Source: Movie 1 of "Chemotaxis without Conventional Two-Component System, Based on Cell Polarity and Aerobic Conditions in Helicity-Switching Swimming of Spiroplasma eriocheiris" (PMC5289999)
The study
S. eriocheiris is a wall-less, helical bacterium without flagella, 2 to 10 µm long, that infects crabs and other crustaceans. The authors sequence its genome, test its responses to chemicals, film its movements and examine its internal structure by electron microscopy.

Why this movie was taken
It shows type-strain cells grown under aerobic conditions, to be compared with a matching movie of cells grown anaerobically. The cells are in medium made viscous with 0.6% methylcellulose and are seen by dark-field microscopy, so they appear bright on black. There is no fluorescent marker, and no attractant is mentioned. Single panel, 401 frames, image width 13.8 µm (302 pixels, about 0.046 µm per pixel), played in real time; the frame interval is not stated and no clock is printed. The anaerobic movie has the same caption format and width, so the identification rests on the file number.

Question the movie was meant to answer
How do aerobically grown cells move in viscous medium, how fast, and does their direction of travel change or stay the same?

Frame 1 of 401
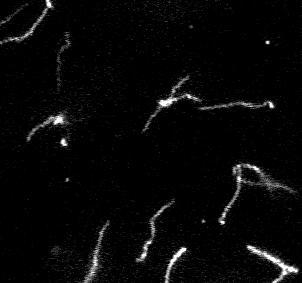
Spiroplasma eriocheiris has neither a rigid wall nor flagella, so its cell body is both skeleton and motor. In spiroplasmas generally, an internal ribbon of fibril protein and MreB-like proteins lies under the membrane along the shortest helical path and holds the cell in a coil. Swimming is thought to come from switches in helix handedness: each switch forms a kink that travels along the body, rotating the segments and pushing fluid backward. Methylcellulose makes the medium resist more, which usually helps these cells convert such shape changes into forward travel. The movie tests how aerobically grown cells use this machinery, how fast they go, and whether they keep or reverse direction.

At the start, about ten slender cells or parts of cells are in view, those lying wholly in the field about 2 to 4 µm long. Fine beading and zigzags along several bodies fit a helix near the limit of resolution. Many cells are bent; the sharper angles could be kinks caught in passage, or simply flexible bodies curving. Some cells cross or touch, and the looped figure in the close-up may be one folded cell or two overlapping. Bright ends may be tightly coiled tips or segments turned toward the viewer. A single frame cannot show who is swimming, or which end leads.

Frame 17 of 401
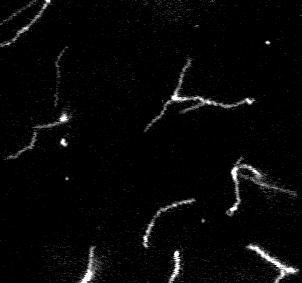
Several cells are swimming lengthwise, each on its own heading, while most nearby specks stay put, so flow of the medium cannot explain it. The cell next to the central tangle slides about 0.8 µm toward it, thin end first with its hooked bright end trailing; its tip starts clear of the tangle, then passes over or under an arm of it. Another thin tip pushes about 0.7 µm out of the tangle, and the faint cell at the left glides about 0.6 µm. The free cell below travels 0.7 to 1 µm as its zigzag smooths into an arc. None reverses.

The leftmost strand proves to be two cells: a gap opens between them by frames 9 to 12, before they touch again. The departing cell hints at the mechanism. Its tip advances about 1.3 µm while its rear is drawn through a sharp bend that stays nearly fixed in space, and a second bend forms closer to the tip. Bends thus pass rearward along the body, as expected if handedness switches start near the leading end, though the helix itself is not resolved. The other cell keeps its rear at the bright spot. The two may have been crossing, or may be sisters parting.

A tip now projects beyond the bend of the looped figure, favouring overlapping cells. The thick cell at the lower right barely moves and may be stuck.

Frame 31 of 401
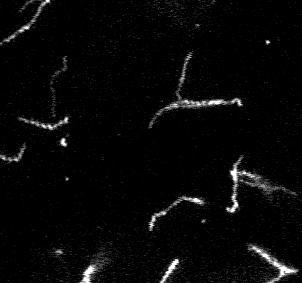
Kinks forming near the front and passing backward appear to drive the free cell below the centre. Its leading tip bends, and the segment ahead of the bend grows from about 0.5 to 0.9 µm; the tip creeps forward while the bend slips slightly rearward. That fits a handedness switch travelling along the ribbon, but helix sense remains unresolved. Tip and rear advance about 0.4 and 0.8 µm, so the bending cell covers ground unevenly.

The two cells at the left are now well apart and both are active. The departing one bends again near its tail as it leaves. The other gains about 0.7 µm at its front while its bright rear stays in place and dims, so it is probably levelling out from a tilted position as it starts to swim.

In the central tangle, the hooked cell continues thin end first by about 0.5 µm and aligns beside its neighbour, while a third cell keeps drawing out of the tangle on a different heading. None of these swimmers reverses. Another hooked cell to their lower right stays almost in place, with fluttering nearby, showing that shape change need not produce travel.

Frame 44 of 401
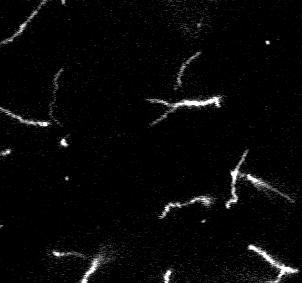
The free swimmer below the centre carries a bend most of the way down its body, strengthening the case for kink-driven swimming. The segment ahead of the bend grows from about 1 to 1.9 µm while the segment behind shrinks from about 2 to 0.7 µm, and the bend slips only about 0.7 µm rearward in space. A fresh bend then forms near the leading tip, as expected if handedness switches start there repeatedly, though helix sense is still unseen.

The second swimmer at the left adds independent support: its rear segment is drawn through a nearly stationary bend until the bend runs off the tail. It advances about 0.8 µm.

The central tangle resolves into three cells. One pulls its tail free and moves off, leaving a gap of about 0.6 µm, so its contact was loose. The hooked cell keeps its own heading, its trailing end moving about 1 µm as its thin front emerges beyond the remaining neighbour. None of these swimmers reverses.

The hooked cell to their lower right extends its upper tip about 0.35 µm past the bright crossing with its neighbour and ripples at the other end. Its slow progress could reflect friction at that contact, or an attachment to the glass.

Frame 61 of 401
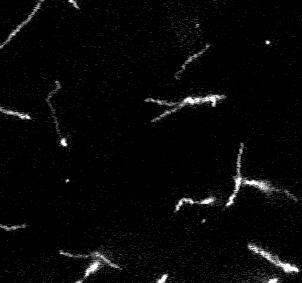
Kinks keep being made and passed to the tail, so forward swimming looks repetitive. In the free swimmer below the centre, the old rear bend straightens out at the tail; the next bend then sharpens at mid-body and shifts rearward along it. The tail advances about 0.7 µm but the blurred front gains only about 0.1 µm, so the cell bunches up or tilts out of focus rather than travelling as a rigid rod.

The swimmer leaving at the left edge also straightens a bend near its tail, which advances about 0.9 µm. Another cell enters below it, its tip moving steadily about 1 µm, and at the lower edge a swimmer's front emerges beyond a bright, blurred neighbour that it crosses without stopping. None of these visibly reverses, whereas the central overlapping pair has almost stalled.

The hooked cell is not held at one point of its body: its bright crossing shifts about 0.3 µm, its hook straightens and its upper tip advances about 0.4 µm while its lower tip stays put, which suggests that it slides past a contact with its neighbour.

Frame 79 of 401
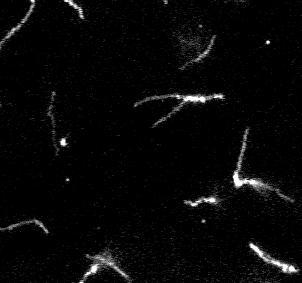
Kinks now arise close to the leading tip and pass rearward in two more cells, so this way of swimming is shared. The cell that entered near the lower left swims in straight for about 1 µm, then kinks near its tip; the segment ahead grows from roughly 0.5 to 0.8 µm as the bend slips back, turning the front onto a new heading without reversal. That fits a handedness switch starting at the front, and suggests kinks can steer as well as propel.

The hooked cell also bends near its upper tip, and the bend spreads down the body and straightens out. Its upper end advances about 0.7 µm and its lower end about 1 µm, confirming that it slides past its neighbour rather than being tethered.

Below, the swimmer that crossed the bright cell draws its tail on by about 1.2 µm, so an overlap need not slow a cell. The faint left cell keeps the heading it has had since the start, advancing about 0.5 µm past a bright spot that stays put. In the central pair, one thin tip resumes extending, by about 0.5 µm. No fully visible swimmer reverses.

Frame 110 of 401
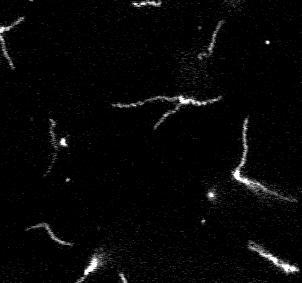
Aerobically grown cells keep making kinks near the front and passing them back without visibly reversing. The swimmer near the lower left first straightens, then forms another kink. While that kink stays almost fixed in space, the segment ahead grows from about 1 to 1.6 µm and the rear shortens by a similar amount. The whole cell, about 2.5 µm long, is now in view.

The free swimmer below the centre shrinks to a bright spot as its tail advances about 1 µm, so it is probably turning end-on and swimming out of the focal plane. That favours tilting over bunching in my earlier reading.

In the central pair, one cell slides about 1 µm along its neighbour, which stays put, and their bright overlap shortens; contact does not hold it.

At the upper left, a front segment re-enters beyond a bend at the field edge as the rear shortens, probably one cell turning roughly 80° through a kink, although two crossing cells remain possible. At the top edge, a bright tip that had extended into view is withdrawn by nearly 1 µm within about ten frames. That is a possible reversal, but its other end is hidden, so a hairpin turn could also pull it back.

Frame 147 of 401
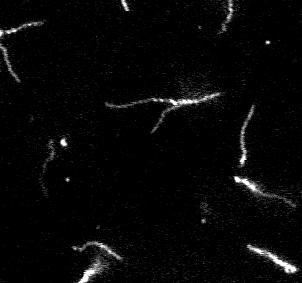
Passing kinks back and shedding them at the tail still goes with steady, one-way travel. The swimmer near the lower left loses its kink off the tail, straightens, then bends again while both ends advance about 2.3 µm. It crosses the bright lower cell without stopping. The cell leaving at the upper right likewise straightens a tail hook as its rear advances about 1.5 µm.

The hooked cell pulls clear of its neighbour, leaving a gap of about 0.5 µm. It had slid almost its whole length past that contact, so the two were crossing and only weakly held, not sisters still joined at one point. The swimmer below the centre blurs away, supporting its exit from focus.

At the upper left, the upper strand, which had been shortening, doubles and then extends inward by about 1.2 µm, while the lower strand gains about 0.6 µm. The doubling suggests that a second cell slides in alongside the departing tail of the turning cell; a reversal of the upper strand cannot be excluded, because its other end is out of view.

The thick cell at the lower right briefly bows into two strands, so it is a folded cell or an adhering pair, which may explain its failure to travel.

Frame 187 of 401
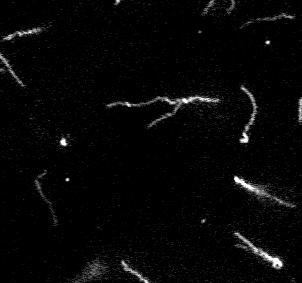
Rearward-passing kinks again accompany one-way swimming, now clearly in the faint left cell. The segment ahead of its bend grows from about 1.1 to 2.1 µm while the rear shrinks from about 1.7 to 0.7 µm, and the cell advances about 1.5 µm. The lower-left swimmer kinks near its front and threads its body through that nearly stationary bend, leaving the field on a steeper heading, so kinks steer as well as propel.

The once-hooked cell keeps its heading, widening the gap to about 1.7 µm with a compact hook at its tail, perhaps where kinks collect before unwinding. A newcomer at the upper right enters smoothly. None of these reverses. At the upper left, the upper cell brings its tail into view behind a front that keeps moving inward; it is only about 1.8 µm long, shorter than the cell that turned there, which supports a separate cell entering rather than a reversal.

The thick cell has begun to slide lengthwise, by about 0.8 µm; its two loose strands and ringed rear suit a hairpin-folded cell or a joined pair. Its neighbour sweeps its free arm about a fixed bright end, probably attached, while the central pair ripples without travelling.

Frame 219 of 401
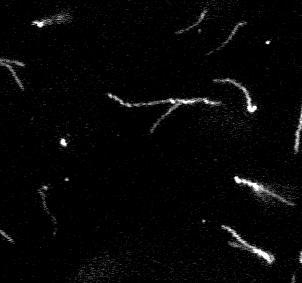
Bends in the rear body now show both how swimmers steer and how they straighten. The newcomer at the upper right arches near mid-body, then carries the bend almost to its tail while advancing about 2 µm on a steeper heading. The once-hooked cell threads through a nearly fixed bend, turning its front sharply across the end of the central pair as its tail advances about 1.5 µm. Neither reverses.

Their tails need a more careful reading. The once-hooked cell's compact hook loosens, then re-forms, and the faint left cell straightens before its tail hooks again after only about 0.6 µm of travel. Successive kinks arriving from the front could explain this, but I cannot trace each one down the body, so bending that starts at the rear remains possible.

At the top edge, one strand withdraws as the other extends inward, probably a single cell pulled through a hairpin beyond view. The central pair and attached neighbour still ripple without travelling, while the thick cell creeps on about 0.6 µm.

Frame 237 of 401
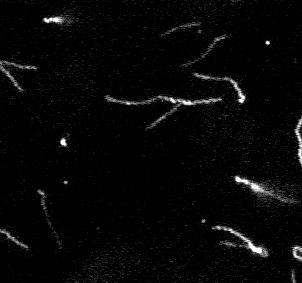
A travelling kink does not guarantee travel, as two neighbouring cells now show. The once-hooked cell first relaxes into a smooth arc as its tail hook loosens, then bends sharply at mid-body. That bend stays nearly fixed in space while the segment ahead grows from about 1.3 to 1.7 µm and the rear shortens from about 1.6 to 1 µm; the front advances about 0.9 µm and the tail about 0.6 µm.

In the central pair, a bend near the thin tip moves inward by about 0.9 µm, yet that tip makes no net advance. Its propulsive machinery is therefore still active, and contact with its partner or the glass probably absorbs the thrust.

The two cells above keep their headings, advancing about 0.7 and 1.1 µm as their tail bends straighten. The faint left cell also straightens, its front gaining about 0.6 µm. None reverses. The thick cell creeps about 0.4 µm while its two strands spread from a shared ringed rear, which still fits either a hairpin or a joined pair.

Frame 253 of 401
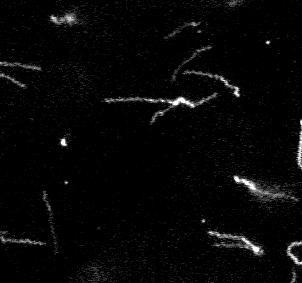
The once-hooked cell shows that swimming can be uneven within one kink's passage. While its mid-body bend travels toward the tail, the segment ahead grows from about 1.7 to 2.1 µm and the rear shortens from about 1.1 to 0.6 µm, but both ends barely move: this time the bend slips rearward through the medium. Once the bend merges with the tail hook and unwinds, the front gains about 0.4 µm and the tail about 0.3 µm. This supports my idea that kinks arriving from the front feed that hook, although the fine zigzags now in its rear have no traced origin.

A cell entering at the lower left threads its front through a nearly fixed bend, gains about 0.8 µm and turns onto a shallower heading. The newcomer above the once-hooked cell also bends near its front and turns more steeply, advancing 0.7 to 0.9 µm. None of these reverses.

The topmost cell has stalled. The thick cell passes a bend down one strand but creeps only about 0.2 µm, so its kinks again yield little travel.

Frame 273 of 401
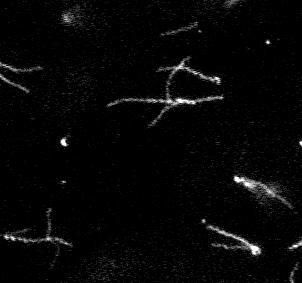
Swimmers now cross neighbours without stopping or reversing, so contact alone does not halt them. The once-hooked cell, nearly stalled before, unwinds its tail hook and then moves steadily, both ends gaining about 1.1 µm. The burst fits release of a kink at the tail. Its front crosses the newcomer and turns at the crossing, so a new kink or the contact itself may steer it. The newcomer also kinks, straightens and advances about 1 µm to the central pair. At the lower left, the entering cell gains about 1.3 µm while the faint left cell passes it, advancing 0.7 to 0.9 µm.

A faint strand now lies beside the entering cell's bright rear. Its tip moves inward about 0.6 µm in the same direction as that cell, so a second cell following it in is more likely than its own tail folded in a hairpin.

The central pair's sharp bends relax, extending one tip about 0.3 µm. The attached neighbour sweeps its arm about its fixed end, and the thick cell straightens a strand while its ringed rear stays put. Their bodies still bend, so attachment or folding probably limits travel.

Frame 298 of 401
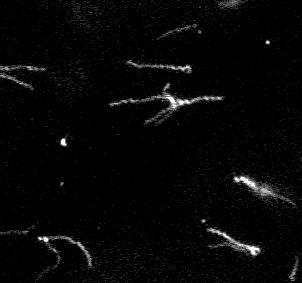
Aerobic swimmers keep one heading even when they cross crowded neighbours. The newcomer threads over or under the stationary central pair: its front emerges below them beside the pair's lower arm, and its tail follows by about 1.5 µm after briefly hooking and straightening. The once-hooked cell clears the newcomer, both ends advancing about 1.4 µm. Its rear is drawn through the bend at their crossing until the body straightens, but the bend vanishes as the newcomer's tail clears, so contact may have helped shape it.

At the lower left, the entering cell bends near its front, then feeds its body through that nearly fixed bend, turning about 70° while its rear gains about 1.6 µm. The faint left cell also kinks mid-body and turns. None reverses.

The faint strand stays behind as the entering cell leaves and creeps inward by itself, which confirms that it is a second cell. The attached neighbour and thick cell still flex without net travel.

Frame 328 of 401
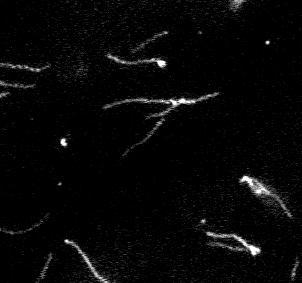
The newcomer completes its passage across the central pair without reversing or dragging it, so the overlap was loose or at different depths. Its front advances about 2 µm and its tail comes free below; the pair's arms bend and relax but gain no ground, so losing the crossing cell does not release them.

The once-hooked cell again moves unevenly. Its front pauses as a bend sharpens near it and the tail catches up, then it surges, for totals of about 0.9 µm at the front and 1.2 µm at the tail. The segment ahead of that bend grows from about 0.5 to 0.9 µm. Meanwhile its tail hook tightens into a knot, so kinks may gather there before unwinding. The topmost cell, stalled for some 50 frames, swims again by about 1.2 µm with the same end leading, so a pause need not end in a reversal.

The faint left cell passes its mid-body kink off the tail and straightens while leaving the field. The strand left behind by the departing bright swimmer extends inward about 0.7 µm, supporting a separate cell. None of the tracked swimmers reverses; the thick cell and its attached neighbour mainly flex.

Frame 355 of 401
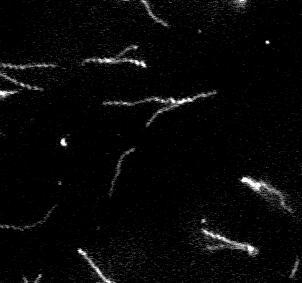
Bends passing down the body appear to feed the once-hooked cell's tail knot, which I had only suspected. As the knot loosens, a mid-body bend stays nearly fixed while the segment behind it shortens from about 1.2 to 0.4 µm. The bend then merges into a renewed knot, which unwinds into a zigzagged tail; the tail advances about 0.8 µm.

The formerly stalled topmost cell closes in as a faint follower, its tail gaining about 1.5 µm, and overlaps the cell's front without stopping either. The fronts can no longer be told apart.

The newcomer moves more evenly after clearing the central pair. It threads through a rear bend, straightens, then hooks its rear again, with both ends advancing about 1.9 µm. Neither it nor the once-hooked cell reverses.

At the lower left, the faint strand that had extended inward continues the same way, its upturned tip gaining about 0.6 µm. The last of the faint left cell's tail draws out at the lower edge as another tip appears beside it, perhaps its own front returning through a hairpin or a second cell.

The central pair, thick cell and attached neighbour flex without clear travel.

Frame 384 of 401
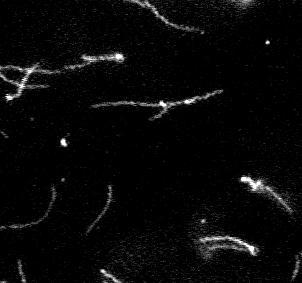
Front-made bends continue to steer aerobic swimmers, now in a bright cell entering at the left edge. Its front turns steeply across two neighbouring strands while a nearly fixed bend feeds body through: the segment ahead grows from about 0.9 to 1.7 µm, then the tail appears as a small hook. Crossing does not stop it. The faint strand at the lower left also keeps advancing, by about 0.9 µm, as its front curves upward.

The once-hooked cell and its follower lie side by side, and two fronts separate again. The bright tail gains about 1 µm, then stalls as a knot re-forms while the lower front continues. The follower's tail seems to have merged into that bright region, so the knot may include both tails.

The newcomer moves evenly, both ends gaining about 2 µm as its tail hook unwinds and further bends form. None of these reverses.

The central pair, long stalled, now slides slightly apart: opposite tips gain about 0.5 and 0.25 µm while the lower arm shortens. The contact thus yields slowly as the two cells pull against each other. The thick cell and attached neighbour only flex.

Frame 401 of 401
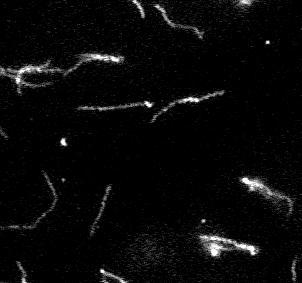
The long-overlapping central pair comes apart, which shows that their own thrust can break a contact. The left cell barely advances at first, then slips free abruptly and keeps going, its front gaining more than 0.6 µm with a compact knot at its tail. Its partner stays put while its sharp bend relaxes into an arc, as expected if the contact had held it under strain. The left cell had arrived as a separate swimmer and slid along its partner, so this is release from adhesion or entanglement, not sisters finishing division.

Contact holds others: the once-hooked cell and its follower barely move, side by side and almost tip to tip with a strand from the left edge. The newcomer also pauses, though nothing visible blocks it.

The bright cell at the left edge unwinds its tail hook and bends again. The segment ahead grows from about 1.1 to 1.5 µm, and both ends advance about 0.6 µm. Below it, the faint lower-left cell kinks near its advancing tip, and the segment ahead lengthens to about 1.3 µm through a nearly fixed bend. The attached neighbour and thick cell only flex.

Overall, aerobic cells make kinks near the front, pass them rearward and mostly keep direction, with no confirmed reversal of a fully visible swimmer. Net travel of isolated swimmers averages roughly 0.02 to 0.06 µm per frame, pauses included; true speed needs the frame interval.

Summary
*S. eriocheiris* swims by bending its own body. Kinks, probably switches of helix handedness driven by the internal ribbon (the helix sense was not resolved), form near the front, pass rearward and unwind at the tail. The free swimmer below the centre showed this early: its bend moved down the body and a new one formed near the tip (frames 31–61). Other cells then did the same, often threading through nearly fixed bends that turned the front (frames 79–253). Several swimmers crossed neighbours without stopping (frames 50–328), and one of the three cells in the central tangle pulled free and moved off (frames 31–44). The once-hooked cell slid off its neighbour by frame 147, then moved in pauses and surges as its tail knot tightened and unwound (frames 219–370), before stalling beside a follower. Some cells bent without going far: the attached cell swept its free arm about a nearly fixed end, and the thick cell, perhaps folded or doubled, crept and later only flexed. In the long-overlapping central pair, one cell slipped free near frame 393 while its partner stayed.

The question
The movie answers this partly. Direction is fairly clear: tracked swimmers turned but kept the same end leading. The faint left cell is the best case, travelling more than 7 µm with one end in front (frames 1–250); the lower-left swimmer (61–187), the newcomer (187–384) and the once-hooked cell (110–355) agree. In several cells the thin end led and a compact bright end trailed. Possible reversals at the top edge (79–92) and upper left (110–147) involved cells with one end out of view, and the second is better explained by another cell entering. Rare reversals are not excluded: another of the authors' movies, of aerobically grown cells in buffer with methylcellulose, shows a cell reversing. The mode of movement is well supported, although helix switching is inferred. Net travel was about 0.02–0.06 µm per frame in different isolated cells, pauses included, but true speed needs the frame interval; other work gives up to 5 µm/s for spiroplasmas in viscous media (PMC8432965). Any effect of oxygen needs a measured comparison with the anaerobic movie, where cells also bend and some also travel.

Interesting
1. Kinks may steer as well as propel. Fronts turned as the body fed through nearly fixed bends (frames 79, 187, 298, 384). I am fairly confident of the turning, less of its cause, because contacts may shape some bends. Tracking isolated cells in three dimensions, with helix handedness resolved, would test whether kink timing sets the turn.

2. Kinks may collect in a tail knot and release in bursts. The once-hooked cell surged after its knot unwound (frames 253–273), and a mid-body bend merged into a renewed knot (355). Confidence is moderate, from one cell; strong fluctuations of speed within single spiroplasmas are known (PMC6244147). High-speed imaging of many cells could relate kink arrival, knot size and speed.

3. Contacts can absorb thrust and then give way. In the central pair, one cell arrived as a separate swimmer, slid along its partner, rippled in place for much of the movie, then slipped free by frame 401. Unfinished division is therefore unlikely; weak adhesion to each other, entanglement or attachment of the partner to the glass could all hold them. Mixing two differently labelled populations and varying the surface coating would separate these.

